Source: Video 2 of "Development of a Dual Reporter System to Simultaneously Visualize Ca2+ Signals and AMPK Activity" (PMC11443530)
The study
The authors build a genetically encoded fluorescent reporter of the energy-sensing kinase AMPK, called AMPK-SPARK, and test it in cultured cells under different stimuli.

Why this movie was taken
It tests the reporter in live HEK293 cells under a combined stimulus: glucose removal (energy stress) together with ATP and BHQ, compounds that mobilise Ca2+. Glucose is later given back and the compounds withdrawn, using continuous perfusion; the times of these switches are not marked in the two frames seen. Green is the EGFP-tagged AMPK-SPARK, transiently expressed. It is designed to gather into bright droplets when AMPK phosphorylates it and to disperse when phosphatases act; green brightness here is not a calcium signal. Single panel, one imaging position. The printed clock runs from 00:00 to 29:30, taken as min:s, over 60 frames (about 30 s apart if evenly spaced). Scale bar 10 µm.

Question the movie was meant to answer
Does the distribution of the reporter within cells change during and after the stimulus, and if so when, in which cells, and does any change last?

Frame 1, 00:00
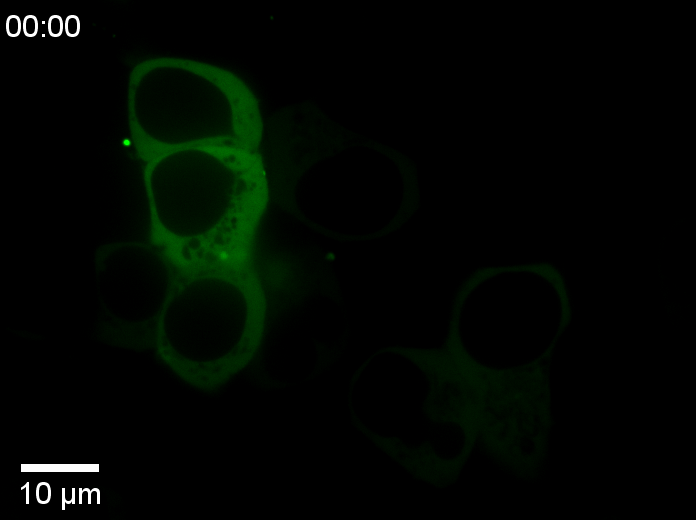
These HEK293 cells hold AMPK-SPARK in a largely dispersed state, which suggests that phosphatases are keeping pace with AMPK, so few reporter molecules are phosphorylated and cross-linked. AMPK is known to be activated when AMP and ADP rise relative to ATP, with LKB1 phosphorylating its catalytic subunit, and also by Ca2+ through CaMKK2. Glucose removal should engage the energy-sensing arm. Extracellular ATP, acting through purinergic receptors, releases Ca2+ from the ER, while BHQ blocks the SERCA pump that would refill it, so the two should drive the Ca2+ arm. In SPARK designs, phosphorylation lets multivalent reporter molecules bind one another and condense into droplets.

At this moment the reporter fills the cytoplasm smoothly and is largely excluded from the big, dark nuclei; smaller dark holes, clearest in the middle cell of the bright column, are probably vesicles or other organelles that exclude it. Transient expression differs widely: three cells are rich in reporter and their neighbours hold little. Because condensation depends on concentration, poor expressers may fail to form droplets even if their AMPK is active. A few spots already exist, one apparently within the bright column and the brightest just outside its edge; these could be pre-existing aggregates or debris, so they are not evidence of AMPK activity.

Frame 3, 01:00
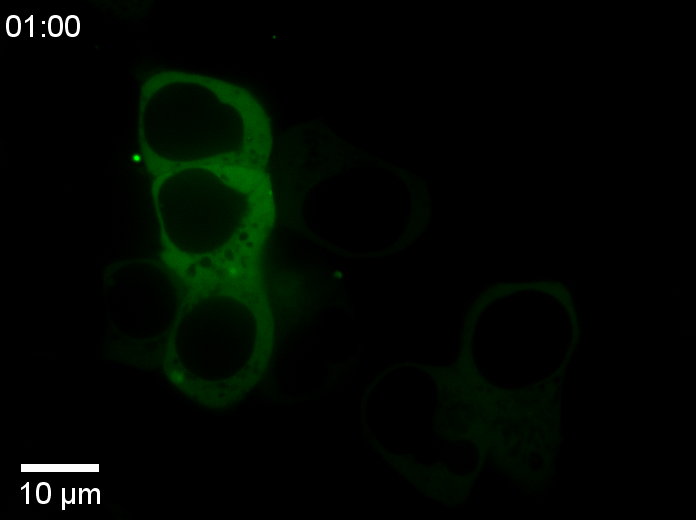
AMPK-SPARK stays dispersed over this first minute, so no cell shows the many-droplet response expected if phosphorylated reporter were cross-linking faster than phosphatases release it. Whether the stimulus has begun is not marked, so this may still be baseline, or AMPK activity may be too low or too recent to drive condensation. The spots already present neither multiply nor clearly grow. One diffuse bright patch emerges near the outer edge of the lowest reporter-rich cell, but a single blurred patch could equally be an older aggregate drifting into the focal plane.

The cells are otherwise active. In the middle cell the reporter-excluding compartments change position and outline within 30 s, as expected for mobile endosomes or other vesicles, perhaps carried along microtubules. The nuclei of the upper two cells become indented on the side facing the thicker cytoplasm, perhaps pressed by the cytoskeleton or crowded organelles, though a small focus shift could contribute. Neither change reports AMPK activity.

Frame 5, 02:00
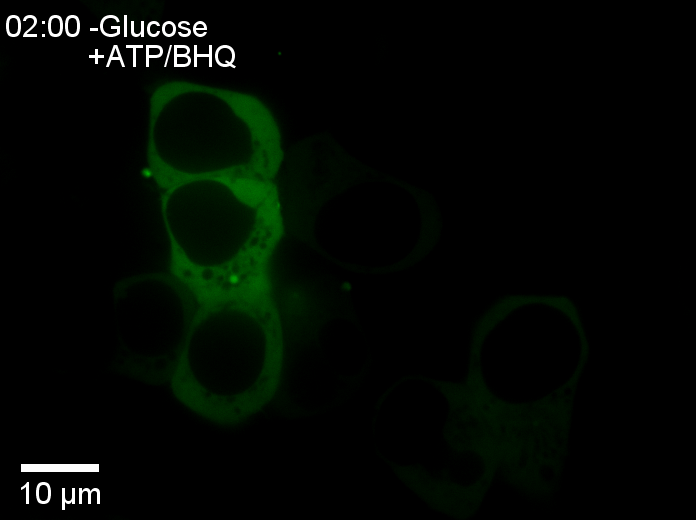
The cells have now entered the combined stimulus, as the label present by 01:30 shows, so the dispersed reporter seen up to 01:00 was the unstimulated baseline. About half a minute later AMPK-SPARK still fills the cytoplasm smoothly in all three strong expressers, without a new set of droplets. Ca2+ release through purinergic receptors typically takes seconds, but this reporter cannot show it. CaMKK2 must still activate AMPK, and enough reporter must be phosphorylated to condense; perfusion exchange and any fall in cellular energy probably add delay.

The lone spot in the middle cell becomes brighter and sharper, but it predates the switch and may simply have moved into focus. The lowest cell's patch disappears by 01:30, favouring an aggregate passing through the focal plane over a growing condensate. Reporter-excluding vesicles keep rearranging in the middle cell, as they did at baseline, so this is not a stimulus response.

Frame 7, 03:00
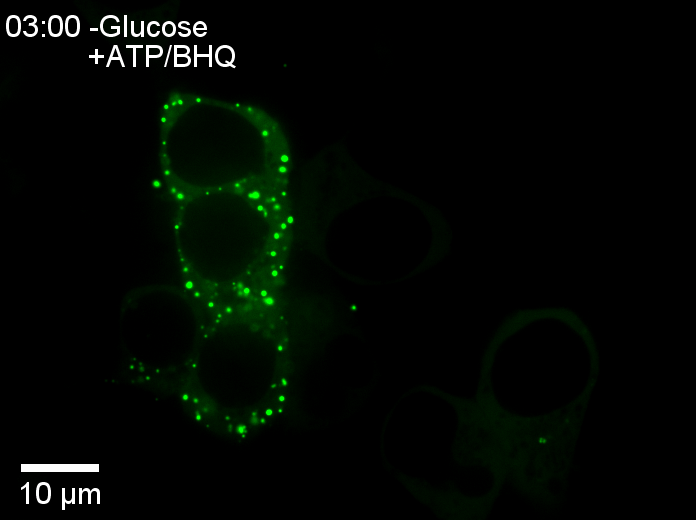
AMPK-SPARK is now condensing, so phosphorylation by AMPK has probably outrun phosphatase activity within about 90 s of the stimulus label appearing. The cells do not switch together: by 02:30 the middle cell is filled with small droplets while its two bright neighbours have only a few at their edges, and by 03:00 all three are studded. Beforehand the upper cell held nearly as much diffuse reporter as the middle one and the lowest only about half to two-thirds, yet both lag alike, so the middle cell's lead more likely reflects earlier kinase activation than extra reporter. Such speed fits Ca2+ acting through CaMKK2: in the same study's endothelial cells with a related reporter, clusters appeared about 1 min after ATP/BHQ but 5–6 min after glucose removal alone. Both were applied together here, so the two arms cannot be separated.

The diffuse cytoplasmic reporter dims as droplets appear, which indicates redistribution of existing protein. In the middle cell many fine droplets give way to fewer, larger ones, probably by fusion or ripening. A dim cell beside the lowest one also forms small droplets, and another makes a tiny pair, so low expression limits the response without always preventing it; the dim cell beside the upper two stays diffuse.

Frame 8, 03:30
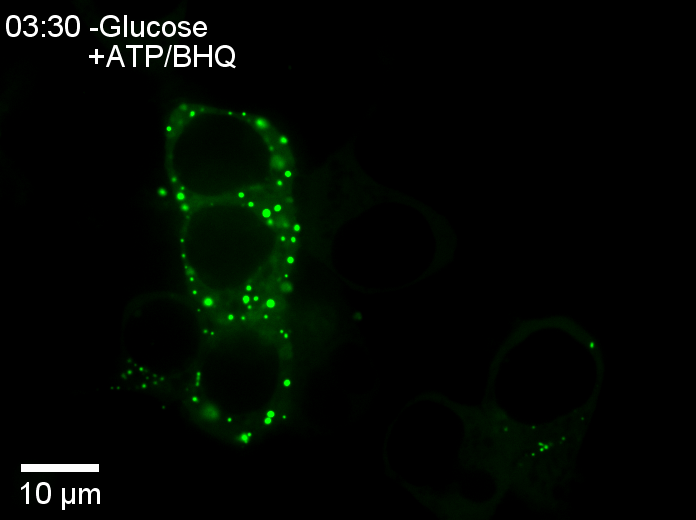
AMPK-SPARK has moved from forming droplets to coarsening them in the strong expressers, while weaker expressers are still catching up. In the middle cell, an elongated double droplet near the upper neighbour and a touching pair below the nucleus each appear to be replaced by a single larger, round body. That suggests liquid-like fusion, although tracks cannot be proven across 30 s, and ripening could contribute. Fewer, larger droplets therefore need not mean that AMPK activity is falling. Movement through the focal plane, suggested by blurring of one isolated spot outside these cells, can also hide some droplets, so their number alone is unreliable.

The dim cell that had only a tiny pair now holds a small cluster, several scattered specks and one droplet at its far edge. Its later response fits scarce reporter taking longer to reach the condensation threshold, though slower AMPK activation is possible. The dim cell beside the upper two remains diffuse. No cell shows reporter dispersal, so phosphorylation probably still outweighs dephosphorylation.

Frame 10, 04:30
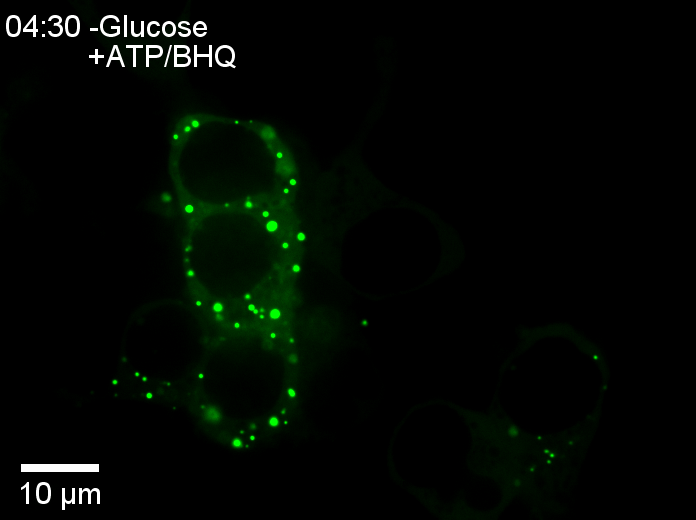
The AMPK-SPARK droplets keep coarsening under the unchanged stimulus, and fusion now has better support. In the middle cell, the large droplet near the upper neighbour and the one below the nucleus each touch a smaller partner at 04:00. By 04:30 each pair appears as one larger, round body, and a touching pair in the lowest cell had already become a single droplet by 04:00. Rounding up within about 30 s suggests that the condensates are liquid, with phosphorylated reporter still able to exchange bonds. The small droplets clustered below the middle nucleus are still separate at 04:30, so not every close neighbour has merged yet.

The dim cell beside the lowest one follows the same course, its many specks giving way to a few larger droplets, while the other responding dim cell keeps mostly fine ones. The dim cell beside the upper two stays diffuse. The cytoplasm does not clearly brighten as droplet number falls, so reporter is probably being consolidated rather than released by phosphatases. Focus changes still make exact counts unreliable.

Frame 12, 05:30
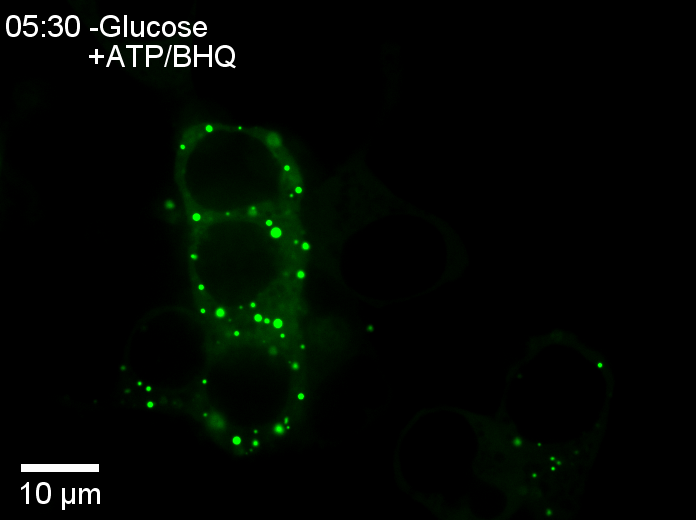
The AMPK-SPARK droplets have settled into slower coarsening while the stimulus continues, so the reporter's phosphorylation is probably being sustained. Most large condensates in the middle cell keep their size and their places around the nucleus, as expected once droplets are fewer and meet less often. The cluster of small droplets below this nucleus has become mainly a short row of larger, distinct droplets by 05:30, probably through fusion, although some may have left the focal plane. An elongated body at the edge of the lowest cell also rounds up by 05:00, supporting liquid-like relaxation. Contact does not guarantee merging, however, since the largest droplet near the upper neighbour still has its smaller partner close beside it.

The two responding dim cells retain droplets, while the dim cell beside the upper two remains diffuse. No cell shows clear cytoplasmic brightening, so there is no sign yet of phosphatase-driven dispersal. Droplets that fade and return in the lowest cell probably reflect focus.

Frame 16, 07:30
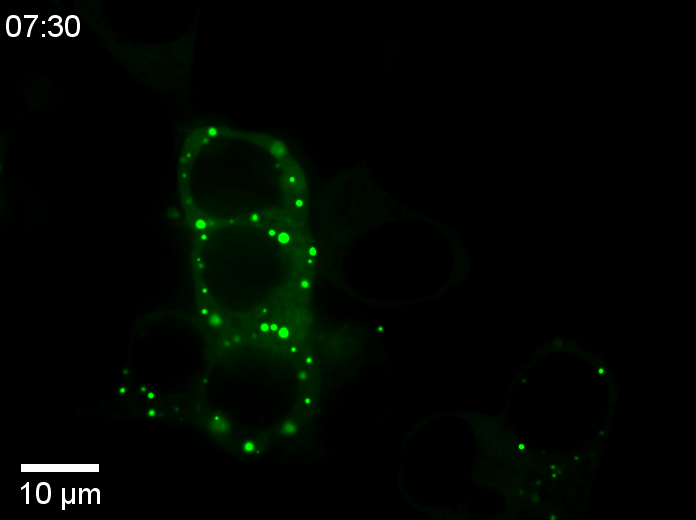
The cells have left the combined stimulus, since the label is gone by 06:30, yet AMPK-SPARK remains largely condensed a minute later. Dispersal may just be starting in the upper cell: its cytoplasm brightens by about a fifth between 05:30 and 07:30 and small droplets along its edge thin out, as expected if phosphatases are gaining on the kinase there first. An isolated spot beside this cell blurs meanwhile, so a focus change could contribute. The middle and lowest cells' diffuse signal does not rise. Medium exchange takes time, SERCA must recover as BHQ washes out before the ER can refill, and AMPK itself must be dephosphorylated. Even then, the many bonds within a droplet could release reporter slowly, so persistent droplets do not prove that AMPK is still active.

In the middle cell, the largest droplets keep their size, and the row below its nucleus stays as three bodies although they lie closer together. One droplet at this cell's outer edge remains slightly elongated from 06:00, suggesting either slower merging or two overlapping droplets. Both responding dim cells keep droplets; the one beside the upper two is still diffuse.

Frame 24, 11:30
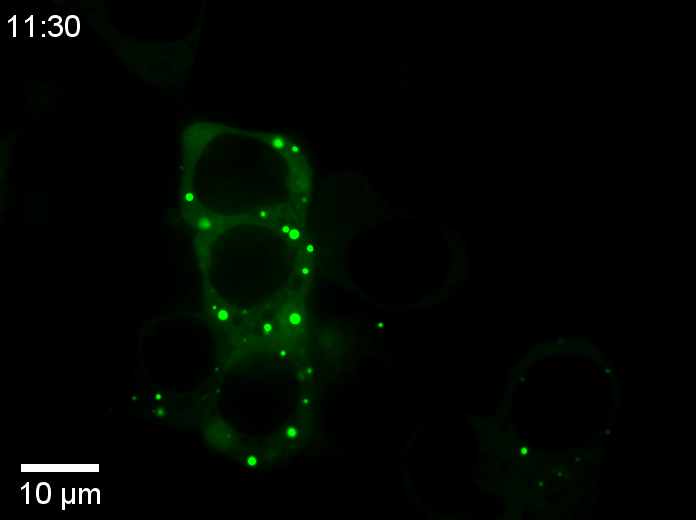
AMPK-SPARK is dispersing first in the upper cell, as phosphatases there probably outpace AMPK several minutes after the stimulus label vanished. Its cytoplasm keeps brightening to 11:30 while many droplets at its edges disappear. The middle cell also loses most small droplets along the margin opposite its large peripheral ones by about 09:30, but its diffuse signal does not rise, so fusion or ripening could explain that loss as well as release. The two responding dim cells keep fewer or fainter droplets, as expected where scarce reporter lies close to the condensation threshold. One isolated spot outside the cells stays sharp while another blurs, so a shift of the whole field is a weaker explanation, though droplets still move in and out of the plane.

Fusion continues alongside this loss: below the middle nucleus, a touching pair and a neighbouring large pair each become one body by 11:00. The large pair, about 1.3 and 1.0 µm wide, gives a body of about 1.5 µm, as expected if volume is conserved. The remaining condensates are therefore still fluid. Large droplets persist, perhaps because they hold more cross-linked reporter and have less surface for their volume, so recovery is partial.

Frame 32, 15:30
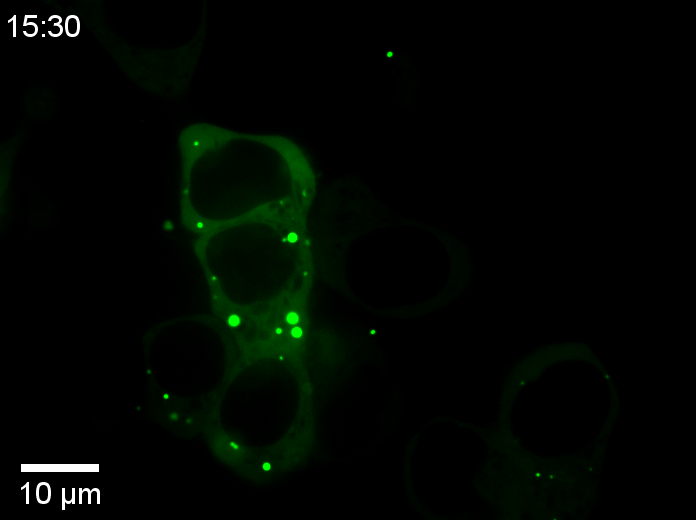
Dispersal now clearly dominates, so phosphatases are probably stripping AMPK-SPARK faster than the declining AMPK activity can phosphorylate it. The upper cell leads: its cytoplasm brightens further, and the droplet on its outer side shrinks progressively from about 1 µm at 12:30 to 0.5 µm at 15:00. Only small droplets are in focus there by 15:30, but its largest blurred out of the plane after 13:00 rather than visibly shrinking, so it may survive. Cytoplasmic brightening favours release of reporter over ripening or focus alone, and the middle cell's diffuse signal now begins to rise too. The middle cell's two edge droplets and the small partner beside its large upper droplet also shrink, as do droplets along one side of the lowest cell. In the farther responding dim cell, the main droplet is reduced to a speck by 13:00.

The middle cell's largest droplets persist, including the fused body below its nucleus, which stays near 1.5 µm. Recovery is thus uneven between and within cells, perhaps because bigger condensates dissolve more slowly. A second large body above the fused one emerges from blur by 15:00, so it probably moved into focus rather than forming anew.

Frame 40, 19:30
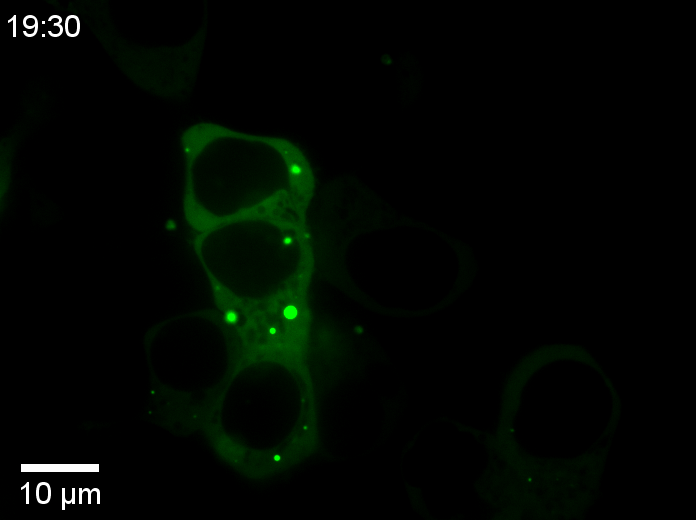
AMPK-SPARK continues to return to the dispersed state, consistent with phosphatases outpacing the residual kinase, but the remaining condensates are still fluid enough to fuse. In the middle cell, the two large bodies below the nucleus touch at 16:00 and remain a lopsided pair at 17:00. A smaller body rises out of blur to touch them at 17:30, and by 18:30 one large, round droplet about 1.9 µm wide remains, close to the 2 µm expected from joining the two. This is slower than the earlier fusions, perhaps because the bodies are bigger or more viscous, or because they first overlapped in depth. The large survivor therefore reflects consolidation, not renewed AMPK activity.

Elsewhere in this cell, the upper droplet loses its small partner by 17:00 and shrinks from about 1.4 µm at 16:30 to 0.8 µm at 19:30, while most specks along the margins fade. The cytoplasm of all three strong expressers brightens modestly, supporting reporter release, and the responding dim cells retain only sparse specks. Blurring of the isolated spots means some late dimming could be focus.

In the upper cell, a droplet about 1.5 µm wide appears at 16:30 and repeatedly leaves and re-enters the focal plane, so it is more likely an older condensate than new condensation.

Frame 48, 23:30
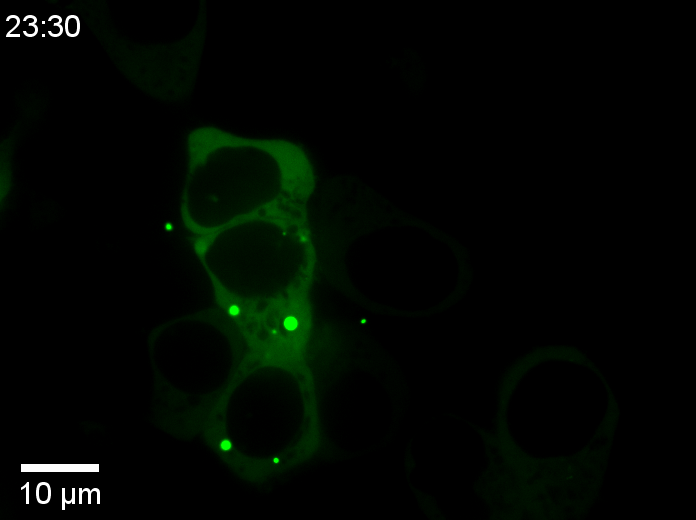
AMPK-SPARK keeps dispersing slowly, so phosphatases probably still outpace the kinase, about 17 min after the stimulus label vanished. The upper cell's diffuse signal is back to about its starting brightness, while the other two strong expressers remain below theirs. The small droplet beside the middle cell's largest condensate gives the cleanest evidence of dissolution: it shrinks from about 0.8 µm to a faint speck, even as an isolated spot outside the cells sharpens, so focus loss is a poor explanation. The droplet at this cell's upper nuclear edge instead holds near 0.8 µm to 22:30 and is missing by 23:30, so it may have left the plane. The responding dim cells lose nearly all their remaining specks, as expected where scarce reporter falls below the condensation threshold first.

The largest condensate stays about 2 µm wide, probably because it holds more cross-linked reporter per unit of surface, so its survival does not show continuing AMPK activity. A blurred neighbour touches it at 21:00 and is gone by 21:30, through fusion or movement out of plane. The bright droplet at the lowest cell's edge is not new condensation, since it was briefly sharp at 20:30 and otherwise left a defocused patch there. The upper cell looks diffuse, but its droplet keeps leaving and re-entering the plane, so full recovery there is unproven.

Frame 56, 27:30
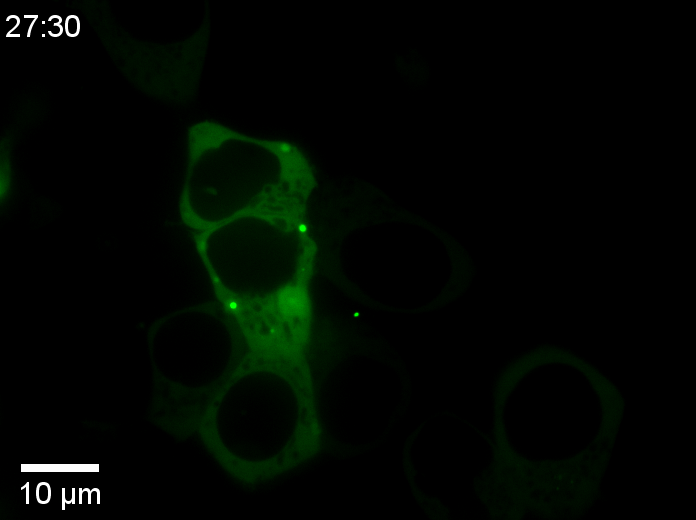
AMPK-SPARK is mostly dispersed about 21 min after the stimulus label vanished, but this interval shows droplets moving more than dissolving. The middle cell's largest condensate is still sharp and full-sized at 24:30, then becomes a broad glow from 25:00 that brightens again at 26:30 before fading, as expected if it moves around just outside the focal plane, so it has probably survived. The lowest cell's big edge droplet also disappears by 25:30, too suddenly to count as the slow shrinkage seen earlier, and its smaller one is gone by 26:00. That cell now looks diffuse in this plane, and its cytoplasm brightens, though full recovery is unproven.

Droplets appearing at the margins of the upper two cells mostly come and go within a frame or two. The exception lies at their shared edge, where two small droplets sit side by side at 26:30 and one larger droplet, about 0.9 µm wide, takes their place by 27:00, probably through fusion. Without renewed cytoplasmic dimming, these are more likely older condensates entering the plane than AMPK reactivation.

One isolated spot creeps to the middle cell's margin by 26:00, so it cannot serve as a fixed focus reference.

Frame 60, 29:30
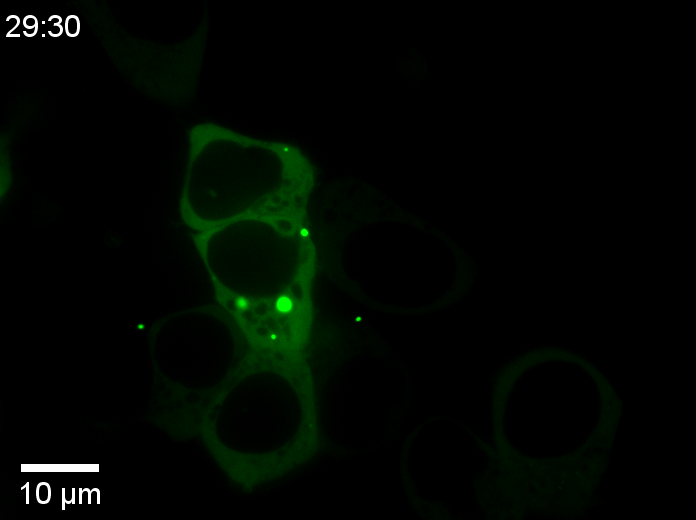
The cells end with AMPK-SPARK only partly recovered: much of it is dispersed, but long-lived condensates remain about 23 min after the stimulus label vanished. The diffuse signal is near its starting level in the upper and lowest cells and still lower in the middle cell, which keeps the biggest condensates. Its largest had not dissolved. It stays a broad glow that almost vanishes around 28:00, then returns sharp, round and still about 2 µm wide at 29:30, confirming that it had lain outside the focal plane. A smaller body across the cytoplasm emerges from haze in the same way, so bodies moving back into the plane explain this better than a new burst of AMPK phosphorylation. Slight cytoplasmic dimming at the end could also be focus.

The shared-edge droplet persists throughout at about 1 µm, and a small one stays at the upper cell's margin. The lowest cell and its dim neighbours look largely diffuse in this plane. Phosphatases have therefore reversed much of the response, while large droplets probably dissolve slowly; their survival alone cannot show continuing AMPK activity.

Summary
AMPK-SPARK reports the balance between AMPK and phosphatases: phosphorylated reporter molecules bind one another and condense, and dephosphorylation lets them disperse. Glucose removal should activate AMPK through falling cellular energy, and ATP/BHQ through Ca2+ and CaMKK2; the movie does not separate these arms. The reporter was dispersed in the cytoplasm at baseline, apart from a few pre-existing spots. The stimulus label was present by 01:30. Droplets filled the middle strong expresser by 02:30 and all three by 03:00, while their diffuse cytoplasmic signal dimmed. Two dim cells also responded. Droplets then coarsened, with touching pairs rounding into single bodies, which suggests fluid condensates. The label was gone by 06:30, but droplets remained at 07:30. The upper cell recovered first: its cytoplasm brightened from about 06:00–07:30 and was back near its starting level by about 20:00. The middle cell's diffuse signal stayed flat until about 14:00 and rose only partly, and the lowest cell's rose late. Dispersal continued slowly to 29:30, when a few droplets remained, including one about 2 µm wide in the middle cell that had grown by fusion.

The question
The movie answers partly. It clearly shows that the reporter's distribution changes: diffuse at 00:00–02:00, condensed at 02:30–03:00 in all three strong expressers, and later or more weakly in two dim cells, while the dim cell beside the upper two stays diffuse. The change outlasts the stimulus: droplets remain at 07:30, fewer at 19:30, and some at 29:30, about 23 min after the label vanished. How completely each cell recovers is uncertain, because droplets drift out of the single focal plane. The movie cannot assign the response to energy stress or Ca2+, nor prove AMPK dependence. In the study's endothelial cells with a related dual reporter, clusters rose about 1 min after ATP/BHQ but 5–6 min after glucose removal, so the 1–1.5 min onset here fits the Ca2+ arm better. Single-stimulus, AMPK-inhibited and non-phosphorylatable controls in these cells would settle it.

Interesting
Large condensates outlive small ones (19:30, 29:30). Cross-linking may make dissolution lag behind dephosphorylation, or AMPK may stay active locally; fusion also rebuilds large bodies during recovery (11:00, 18:30). The persistence is well supported, its cause is not. Z-stacks, FRAP, an acute AMPK inhibitor and phospho-ACC measurements could separate these.

Reporter-excluding compartments become more numerous and larger in the upper cell, from about 0.6 to 1 µm wide, but those at the base of the middle cell's nucleus do not clearly enlarge. This could be endolysosomal or ER swelling after Ca2+ and energy stress, or a different optical section. Confidence is low. LAMP1 and ER markers, with unstimulated cells imaged equally long, would test it.

Cells respond unequally: the middle cell leads bright neighbours by about 30 s, and one dim cell never visibly condenses while other dim cells do. Expression alone is unlikely to explain this: in the companion field (Position 1), under the same stimulus, some bright cells stay diffuse while a dimmer neighbour condenses by 03:00. Differences in Ca2+ or kinase activation are probable. I am confident of the heterogeneity, not its cause. Simultaneous Ca2+ imaging and stable, graded reporter expression would help.

